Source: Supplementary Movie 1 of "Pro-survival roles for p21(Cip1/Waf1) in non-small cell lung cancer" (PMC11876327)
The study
The authors use single-cell timelapse imaging of human lung cancer reporter lines to ask what p21 does during normal proliferation and after chemotherapy, including whether it is involved in quiescence (reversible cell cycle arrest).

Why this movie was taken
It shows the reporter line used to follow p21 in live, proliferating cells. The cells are NCI-H1944 (TP53 wild-type), with both proteins tagged at their endogenous genes; no drug treatment is mentioned for this movie. Two greyscale panels show the same field. Left: mRuby-PCNA, a nuclear protein whose localisation and level change through the cell cycle, used to define cycle phases. Right: p21-mVenus, whose brightness reports p21 protein level. Imaged with a 20x objective, one frame every 10 min; the printed clock, apparently hours:minutes, runs from 01:00 to 48:00 in the usable frames. No scale bar is given.

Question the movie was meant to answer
How does p21 level vary over time and between individual cells, and how does it relate to cell cycle phase and division?

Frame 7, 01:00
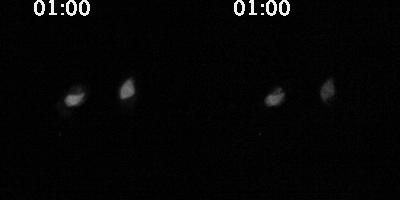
These are two NCI-H1944 lung cancer cells whose decision to divide depends partly on p21, a protein that binds cyclin-CDK complexes and can hold back entry into S phase or mitosis. Because TP53 is intact, p53 can switch on p21 transcription, for example after DNA damage inherited from, or arising during, normal replication. Removal matters as much: in other cells, once replication starts, PCNA loaded on DNA recruits p21 to the CRL4-Cdt2 ubiquitin ligase, which marks it for destruction, so p21 is normally low in S phase and can return in G2. PCNA, the replication clamp, therefore reports cycle phase, gathering into foci during S phase and dispersing from the chromatin at mitosis. The experiment asks how p21 follows this cycle, and why cells differ without drug.

At the start, both nuclei contain PCNA and detectable p21, but the left-hand cell holds more p21 than its neighbour, so the two already differ under the same conditions. PCNA shows no clear replication foci and neither cell is in mitosis. Together with the p21 present, this suggests both are outside S phase, probably in G1 or G2, although foci could be missed at this resolution. One frame cannot separate these phases from quiescence, nor show whether the cells are sisters.

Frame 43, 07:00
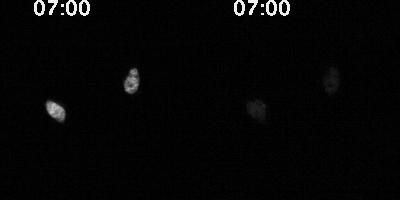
Both cells have started replicating their DNA and cleared most of their p21, so the earlier G1-or-G2 uncertainty resolves to G1, or a pause before S phase. They did this about an hour apart. In the left-hand cell, PCNA turns from smooth to granular by 03:00, while its neighbour stays smooth and holds its p21 level until 03:40. The neighbour then becomes granular by 03:50 to 04:00 and loses about half its p21 within the hour.

That staggered timing argues against bleaching, which should dim both cells together, and fits PCNA-coupled destruction by CRL4-Cdt2, although the ligase itself is not seen. The left cell's p21 falls in two stages: about a third goes between 01:00 and 02:40 while PCNA is still smooth and its total unchanged, and the rest drops faster as the granules appear. The first stage comes too early for replication-coupled loss. In other cells SCF-Skp2 accounts for such slow G1 loss (PMC5364389), though reduced synthesis would look the same.

The cell with more p21 at the start entered S phase first, so p21 level at one moment did not predict order here. By 07:00 p21 remains low while total nuclear PCNA has risen, consistent with ongoing replication.

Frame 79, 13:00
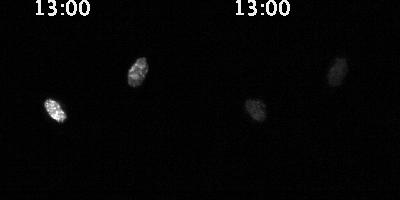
Both cells are still replicating, and the left-hand cell has moved through S phase far enough to show which parts of its genome it is copying. Its PCNA is finely granular until about 09:00, becomes patchy at 10:00, gathers along the nuclear edge and around an interior zone, probably a nucleolus, at 11:00 to 12:00, then breaks into bright, coarse foci by 13:00. In other mammalian cells this sequence marks the switch from early-replicating euchromatin to heterochromatin at the lamina and nucleoli, then to late-replicating blocks, so this cell is probably in late S phase. Its neighbour shows only patchy PCNA by 13:00, without a clear rim, consistent with its later start.

p21 stays low in both cells, as expected if PCNA on DNA keeps driving its destruction. The left cell's p21 signal creeps up only in proportion to its PCNA, and at 12:00 it faintly copies the PCNA rim; residual p21 bound to PCNA or mRuby bleed-through would both do this, so it is not evidence of p21 recovery. In the neighbour, from about 12:40, the p21 signal starts to rise slightly more than PCNA does, a possible first return of p21 while replication foci are still present.

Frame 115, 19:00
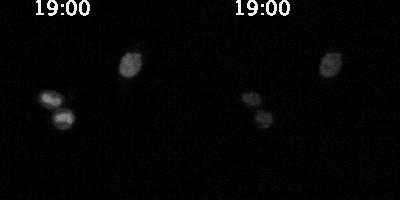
The two cells finish S phase about an hour and a half apart, and only one has divided. The left-hand cell loses its coarse PCNA foci by about 13:20 and its neighbour by 14:50, so they replicate for roughly 10 and 11 hours before entering G2. The left cell keeps p21 low, breaks down its nuclear envelope at about 17:30, after about 4 hours of G2, and has divided by 18:00. PCNA then fills both daughters; by 19:00 the reforming nuclei are concentrating it again.

The neighbour re-accumulates p21. The rise is already under way at 13:00 to 14:40, while its late-S foci persist, and steps up as the last foci vanish, levelling off by about 17:20. This fits PCNA-coupled destruction weakening as fewer clamps stay on DNA and ending with replication. Its PCNA is dimmer than the left cell's before division and falling as p21 climbs, so bleed-through cannot explain this. Because the left cell shows no clear rebound, ending destruction is not enough: p21 synthesis probably differs, perhaps through p53 and replication damage. Whether p21 is delaying the neighbour's mitosis is still unclear. The daughters start with little p21, and its slight concentration by 19:00 may be re-import rather than synthesis.

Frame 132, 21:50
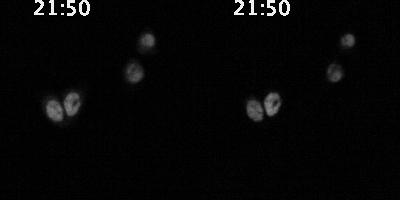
The neighbour has now divided despite its p21, so the p21 that returned in its G2 was not enough to block mitosis. That p21 eases by about a tenth during the last hour before its nuclear envelope breaks down at about 20:20, spilling PCNA and p21 through the rounded cell, and two daughters are present by 21:00. Both signals dim together at breakdown, so the p21 drop there is mainly dilution, not destruction. Its G2 lasted about five and a half hours against about 4 in the left cell, consistent with a p21-imposed delay but not proof of one.

The left cell's daughters are in early G1 and accumulating p21, which roughly triples in each by 21:50 while PCNA does not rise in step. Re-import alone therefore no longer explains their signal; new synthesis probably does, perhaps through p53 responding to inherited damage. In other cells, shut-down of SCF-Skp2 degradation also contributes to a p21 burst after mitosis (PMC5364389). Their mother had little p21 in G2, so that level did not predict theirs. The sisters are also diverging, one holding more p21. The newer pair is still re-concentrating both proteins, so its p21 may be largely inherited.

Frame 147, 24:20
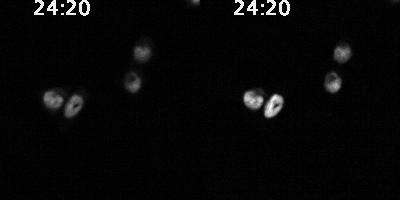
All four daughters are in G1 and building up p21, now including the newer pair. In every one of them p21 roughly doubles between 21:50 and 24:20. In the older pair PCNA falls slightly over the same time, and in the newer pair it changes little, so inheritance and re-import no longer suffice and new synthesis or slower turnover probably contributes. No nucleus shows clear replication foci; the uneven dark areas appear in both proteins, so they probably reflect nucleoli or tilted, partly out-of-focus nuclei.

Without PCNA loaded on DNA, CRL4-Cdt2 should spare p21, letting p53-driven or basal synthesis accumulate. Rising p21 would restrain CDKs and keep Rb active, and reduced E2F output could explain the PCNA decline, though ordinary G1 turnover could too.

The older sisters still differ, but both rise. Their lead over the newer pair can be put down to about three more hours in G1: compared at the same age, a little over three hours after birth, the two pairs hold similar amounts of p21, although one mother carried p21 through G2 and the other had little. Whether any daughter is entering quiescence or just passing through G1 remains open.

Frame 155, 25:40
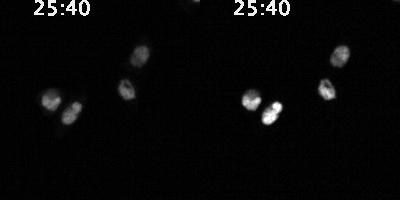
All four daughters remain in G1, with none yet committed to replication: PCNA forms no S-phase foci and p21 shows no S-phase drop. The older sisters have now spent roughly 8 hours in G1, and their p21 is rising more slowly. The richer one brightens by less than a fifth, a gain that its PCNA partly shares, though its p21 signal is reaching the display limit, which hides some of any rise. Its sister's p21 is nearly level. The gap between them persists even though they share a birth time, so time in G1 cannot explain it; unequal p53 activity or inherited damage might. The newer pair is now gaining fastest for its size, adding roughly 40% in each sister with a smaller PCNA change, so synthesis there is probably continuing with little degradation.

By 25:40 the p21-rich nucleus looks pinched into two lobes. Both lobes still hold concentrated PCNA and p21, without the spill that marked envelope breakdown, so this is not mitosis. The brighter lobe shows in both proteins, suggesting folding, tilt or thickness rather than local p21 enrichment. Rising p21 favours a longer G1, but quiescence remains unproven.

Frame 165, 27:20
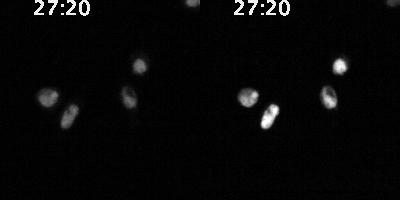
All four daughters stay in G1, or a pause that resembles it, about 9.5 hours after birth for the older pair and 6 for the newer. None forms PCNA foci or shows an S-phase drop in p21, so CRL4-Cdt2 destruction has not restarted. p21 now looks closer to a plateau in the older pair, though display saturation could hide further gain in the richer sister. Its pinched nucleus becomes more evenly elongated without dividing, supporting deformation over mitosis.

The upper newer daughter's nucleus becomes much smaller in projection between 26:10 and 26:50, changing shape along the way, probably as the cell rounds, tilts or moves. p21 brightens markedly and PCNA somewhat, so crowding explains part of the rise; added synthesis is possible. Retained nuclear PCNA argues against mitosis, but early death cannot be excluded yet.

Another cell coming into view at the field edge has clear PCNA but relatively little p21, extending the cell-to-cell variation, although its phase is unknown.

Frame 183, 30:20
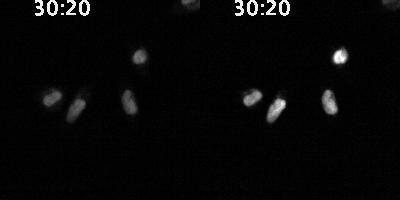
All four daughters remain in G1 or a G1-like pause, but p21 is no longer simply accumulating. In both older sisters, about 12.5 hours after birth, the p21 signal falls by a fifth to a third by 30:20, mostly after 28:00, and PCNA falls with it so that the two keep nearly the same proportion. A loss shared by both proteins does not point to a p21-specific step such as SCF-Skp2 degradation or waning p53 activity; thinner or defocused nuclei, or a general rundown of both proteins in G1, would do it. The richer sister's signal had also reached the display limit, so its true p21 fall may be somewhat larger. No replication foci form, and p21 is still substantial, so S-phase entry cannot be assumed.

The upper newer daughter's nucleus re-expands by 28:20 as its p21 dims, then becomes compact and bright again by 28:50. Its total p21 changes much less than its brightness, so rounding or tilting is the likely cause of most of these swings, and the case for death weakens. Relative to PCNA its p21 still edges up. Its sister's p21 is steadier, with a slight gain. Quiescence remains unproven.

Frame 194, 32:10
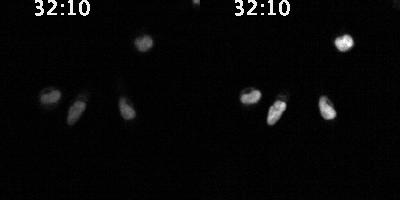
All four daughters remain in G1 or a G1-like pause, about 14.5 hours after birth for the older pair and 11 for the newer. p21 stays high and PCNA smooth to mottled without replication foci. In the older pair p21 now holds roughly steady, which fits synthesis and turnover coming near balance.

The upper newer daughter's nucleus spreads again, yet its p21 stays the brightest of the four. Its total p21 gains about a fifth while total PCNA rises less. Spreading should dilute both signals, so this cell probably holds more p21 than before, and earlier crowding is not the whole story, although display saturation limits the comparison. Its sister gains p21 slightly at most.

The cell at the field edge, if it is the same one throughout, behaves differently. Until about 30:50 it holds a moderate p21 signal with its PCNA; between 31:00 and 32:10 p21 drops to roughly a third relative to PCNA while PCNA stays. That matches the S-phase entry seen in the founders, so a third lineage probably begins replicating here.

The leftmost older daughter shows a thin rim around a dark pocket in both proteins. With p21 still high, this is probably nuclear folding or surrounding cytoplasm, not an S-phase pattern. Quiescence remains unproven.

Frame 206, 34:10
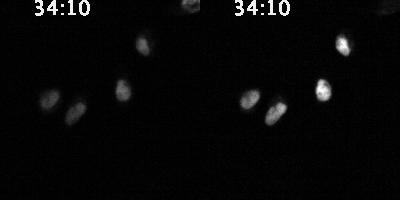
All four daughters remain in G1 or a G1-like pause, about 16.5 hours after birth for the older pair and 13 for the newer, with no clear replication foci or S-phase collapse of p21. The lower newer daughter now gains p21 as it moves toward its sister, mostly after 33:10. Its PCNA rises less and its nucleus is no smaller overall, so added p21 probably accounts for most of this.

The upper sister's nucleus is squeezed into a crescent by 33:10, with a paler zone beside it in both proteins, then partly recovers. This fits folding or tilting, and its retained nuclear PCNA argues against mitosis. Its total p21 slips by about a tenth, so until now nearly equal, the sisters begin to part. The leftmost older daughter's dark pocket closes by 34:10. Both older sisters dim slightly in both proteins at the end, so focus could explain that fall.

The edge cell shows a PCNA rim with internal structure and very little p21. Its p21 fell only two to three hours earlier, so it is probably still early in S phase, with nucleoli or nuclear shape making the rim look marked. It is a useful contrast with these p21-rich cells.

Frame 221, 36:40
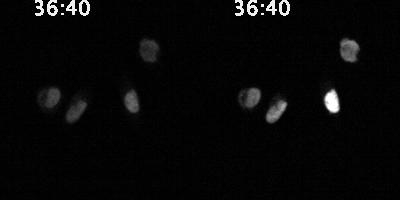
All four daughters remain in G1 or a G1-like pause, about 19 hours after birth for the older pair and 15.5 for the newer, with no replication foci or S-phase collapse of p21, but their p21 levels now move apart. The newer sisters, almost equal at 33:00, diverge in opposite directions. The lower one folds along a dark groove, then becomes much brighter in p21 between 35:50 and 36:40; its total p21 rises by at least a quarter over the interval while PCNA stays level, so crowding explains the sharpest brightening but not the gain. The upper one spreads by 35:50 and dims in both proteins. Spreading explains most of that, yet its total p21 also falls by about 15%, more than its PCNA.

Both older sisters lose p21 too, the leftmost most clearly after 35:30, while their PCNA is steady from 34:30 onward. Slow loss without foci fits reduced synthesis or SCF-Skp2 degradation rather than replication-coupled destruction.

The leftmost daughter's pale zone reopens beside its nucleus in both proteins, either a fold or neighbouring cytoplasm. Before leaving view, the edge cell shows rim and internal PCNA foci with scarcely any p21, consistent with being four to five hours into S phase.

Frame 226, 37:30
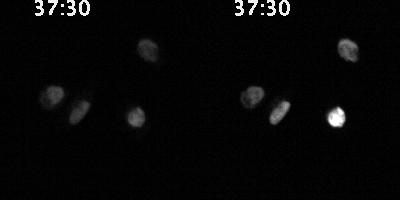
All four daughters remain in G1 or a G1-like pause, about 20 hours after birth for the older pair and 16 for the newer, with no replication foci or S-phase collapse of p21. The most abrupt event is mechanical. The lower newer daughter holds its elongated nucleus until 37:10, then shifts away from its sister and rounds up by 37:20 to 37:30. A jump that abrupt probably reflects an adhesion letting go or the cell body contracting during migration, though the cell's edges are unlabelled. PCNA and p21 both stay nuclear through it, so this is not envelope breakdown.

This cell's p21 remains much the brightest after the change of shape, which makes a single crowded or tilted pose a less complete explanation and favours genuinely high p21, although the nucleus is still compact and the display nearly saturated.

The leftmost older daughter meanwhile goes on losing p21, about a fifth of it in 50 minutes, with its PCNA unchanged. That is a selective, gradual p21 loss before any sign of replication, as the left founder showed before its S phase. The upper newer and elongated daughters change little. Quiescence remains unproven.

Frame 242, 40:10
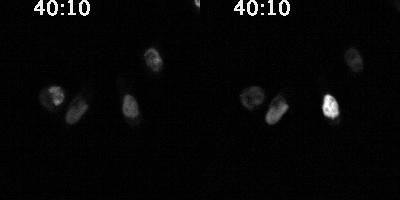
Two of the four daughters, one from each sister pair, now appear to enter S phase, ending a G1 or G1-like pause of about 22 hours in the leftmost older daughter and 19 in the upper newer one. Each gets there in two stages. The leftmost cell's slow p21 loss flattens out between about 38:10 and 39:30; the upper one's continues to slip from about 37:40 and steepens after 39:00. Then p21 falls sharply in both, between about 39:20 and 40:10, as PCNA brightens and turns granular or patchy. Opposite changes in the two proteins rule out simple defocus or flattening and fit PCNA-coupled CRL4-Cdt2 destruction. The slower stage, with PCNA steady, could involve SCF-Skp2 or reduced synthesis.

Their sisters keep high p21 and smooth PCNA, so they remain arrested or delayed. In each pair, the sister with less p21 just beforehand enters first, unlike the original two cells, consistent with p21 setting G1 length. Re-entry shows these long pauses were reversible, though not that they were true quiescence.

In the leftmost cell, p21 now fills the pale zone and PCNA-rich nucleus almost equally. That zone is therefore probably cytoplasm rather than a nuclear fold, with p21 lost selectively from the nucleus.

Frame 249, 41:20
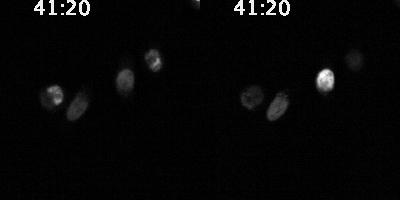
The two re-entering daughters are now more firmly in S phase. In the upper newer one, nuclear p21 fades almost to background by 41:20 while PCNA stays bright and becomes coarsely patchy. That opposite behaviour supports PCNA-coupled destruction. The patches come too soon after entry to indicate late S; large nucleoli and a compact nucleus probably exaggerate them. The leftmost older daughter clears p21 less completely, and its faint remainder, spread through nucleus and probable cytoplasm, may be partly autofluorescence.

Its elongated sister may be following: its p21, edging down since about 39:00, now falls by about a fifth within the hour while total PCNA does not change. The nucleus also spreads and its paler upper end evens out, but spreading alone would not lower the total, so p21 itself is being lost. With PCNA still smooth, reduced synthesis or SCF-Skp2 degradation is likelier than replication-coupled loss, and S-phase entry is unproven.

The lower newer daughter moves back toward its sister and rounds up with p21 still very high, so it remains arrested or delayed while its sibling replicates.

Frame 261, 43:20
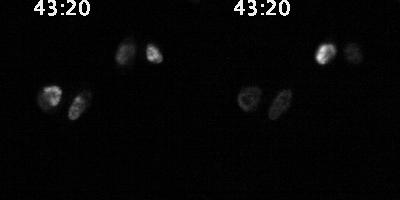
The elongated older daughter now enters S phase, about 25 hours after birth and roughly 3 hours after its sister. Its p21 eases down until 42:30, then drops sharply by 43:00 as PCNA brightens and turns granular. Those opposite changes mark a handover from slow p21 loss to PCNA-coupled destruction, probably by CRL4-Cdt2. By 43:20 its faint remaining p21 extends evenly into the PCNA-poor upper end, so that end is probably cytoplasm.

Both sisters have now left the pause, the one with more p21 later, consistent with p21 lengthening G1 rather than arresting these cells permanently.

The two earlier entrants keep patchy PCNA and low p21. In the upper newer one, the faint p21 signal spreads beyond the PCNA-bearing nucleus, fitting residual cytoplasmic protein or autofluorescence.

Only the lower newer daughter still holds back, about 22 hours after birth, with very high p21 and no replication foci. Its uneven dimming at 43:20 affects both proteins, suggesting tilt or focus.

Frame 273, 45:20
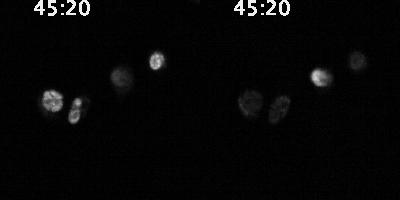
The population has split: three daughters keep replicating with p21 held low, while the lower newer one remains in G1 or a G1-like pause about 24 hours after birth. That cell's p21 stays far above the others' and its PCNA smooth and dim, with no S-phase foci. High p21 restraining CDK, and so E2F output, would explain both, although quiescence is still unproven. It moves away from its sister, and both its signals have dropped by a third or more since 43:10, which is too sudden and too shared for p21 destruction and points to tilt or focus. It looks half-shadowed by 45:00, with p21 partly refilling the shaded side by 45:20; deformation or overlying cytoplasm could do this. p21 has fallen slightly more than PCNA, so a small real loss is possible.

In the leftmost older daughter, the PCNA-filled nucleus rounds up, enlarges and becomes more evenly granular, consistent with continuing S phase. Its elongated sister now has granular, edge-enriched PCNA in a pinched nucleus, supporting its recent entry. The upper newer daughter's PCNA shrinks to a blurred bright spot at 43:40 but recovers by 44:00 to 44:20, so this was probably brief rounding or defocus, not mitosis or death.

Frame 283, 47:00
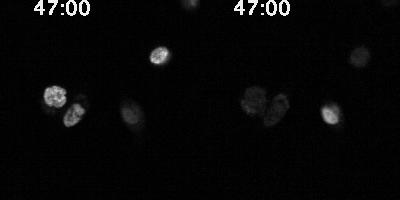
The same split persists, and the holdout shows that delayed division does not mean inactivity: about 26 hours after birth, the lower newer daughter migrates nearly two nuclear lengths away from its sister, still rich in p21 and without replication foci. A faint PCNA tail lies ahead of its nucleus at 45:40 to 45:50, and the nucleus then moves that way, probably following cytoplasm extended in front. The nucleus compacts by 46:40 and re-expands by 47:00, so its changing p21 brightness is probably mostly deformation, although p21 relative to PCNA also drifts down by about a tenth. The persistent dim fringe beside the nucleus may be cytoplasm.

The three replicating daughters keep p21 low. The elongated older daughter's pinched PCNA opens into one broad, granular nucleus by 46:30, and the upper newer daughter's also spreads. The two earliest entrants, about 7 hours into S phase, still lack clear coarse late-S foci.

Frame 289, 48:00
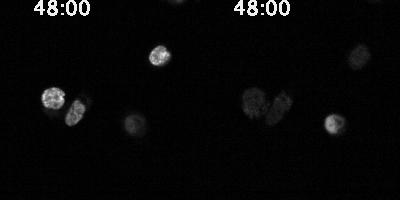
The recording ends with the split intact: three daughters replicate with p21 held low, while the lower newer one remains in G1 or a G1-like pause nearly 27 hours after birth. That holdout's p21 dims somewhat as its nucleus rounds and shifts, and its p21 relative to PCNA is now about a quarter below its level at 43:00. Its PCNA neither brightens nor turns granular, so S-phase entry is not supported, but it may have begun the slow p21 loss that preceded entry in the others. A dark pocket ringed by fainter p21 sharpens beside the nucleus by 47:50, probably cytoplasm around a vacuole or a nuclear fold.

The two earliest entrants, about 8 hours into S phase, show brighter PCNA patches but no clear late-S pattern, and none of the three divides. In the elongated daughter, the remaining p21-channel signal forms specks at the PCNA-poor end, favouring cytoplasmic autofluorescence over active nuclear p21.

Across the movie, p21 accumulates in G1, slips slowly and then falls sharply at S-phase entry, while its G2 return varies. Later entry in the p21-richer sisters fits p21 setting pause length, though that is correlation, and the holdout's fate is unknown.

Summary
P21 holds back CDKs before replication, and its nuclear loss accompanies S-phase entry. Two founder cells held p21 at 01:00, then cleared it as PCNA turned granular (about 03:00 and 03:50). p21 stayed low for most of a 10 to 11 hour S phase, consistent with known PCNA-coupled CRL4-Cdt2 destruction, though the ligase was not seen. One founder left S phase at about 13:20, kept p21 low and divided between 17:30 and 18:00. The other began to regain p21 in late S, from about 12:40, and faster once its foci vanished at 14:50, yet broke down its nuclear envelope at about 20:20 and formed two daughters by 21:00.

All four daughters then built up p21 in a long G1 or G1-like pause, probably through new synthesis, perhaps p53-driven. One from each pair lost p21 and began replicating around 39:40 to 40:10, and a third followed by 43:00. The fourth kept high p21 and smooth, dim PCNA at 48:00, nearly 27 hours after birth, still moving about. No daughter divided within the recording.

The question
This movie answers partly. The cycle relationship is clear: p21 is present in G1, drops at S-phase entry and stays low through most of S, in both founders (01:00 to 07:00), three daughters (39:40 to 43:20) and probably a cell at the field edge (31:00 to 32:10). Its G2 return is variable, seen in one founder of two, and did not prevent division. Variation between cells is also clear: at 41:20 and 48:00, one daughter is p21-rich while its sister replicates with little. In both pairs the sister with more p21 shortly beforehand entered later or not at all, but the founders did not follow that order. Few lineages, some display saturation, changing nuclear shape and focus limit measurement, and causation and quiescence remain untested.

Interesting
First, the daughters reached visibly higher p21 than their mothers showed at 01:00 and waited at least 19 hours. This could reflect replication damage inherited from the mothers, or accumulating light damage; the founders' earlier G1 was mostly unseen. About three hours after birth both pairs held similar p21 although their mothers' G2 levels differed, so inherited protein is not the main source. The rise is fairly certain, its cause is not. Varying light dose and tracking 53BP1 or p53 across generations would separate these.

Second, p21 declined slowly, with PCNA steady, for about two hours or more in the first founder and roughly four to eight hours in the re-entering daughters before the sharp loss that came with PCNA foci. In other cells SCF-Skp2 accounts for slow loss in G1 and CRL4-Cdt2 for the abrupt one (PMC5364389); reduced synthesis is an alternative for the first stage. I am fairly confident of two stages, not of the enzymes. Skp2 or Cdt2 depletion, a PIP-degron mutant and a CDK2 sensor would test this.

Third, sister cells sharing a birth time diverged in both p21 and S-phase entry, at different times: the older pair within a few hours of birth, the newer pair only after about 12 hours, when one sister's p21 rose and the other's fell. So divergence need not be set at division. Unequal damage or p53 activity could explain it; I am confident of the divergence, not the cause. Many sister pairs with p53 and damage reporters, plus p21 knockout, would test it.

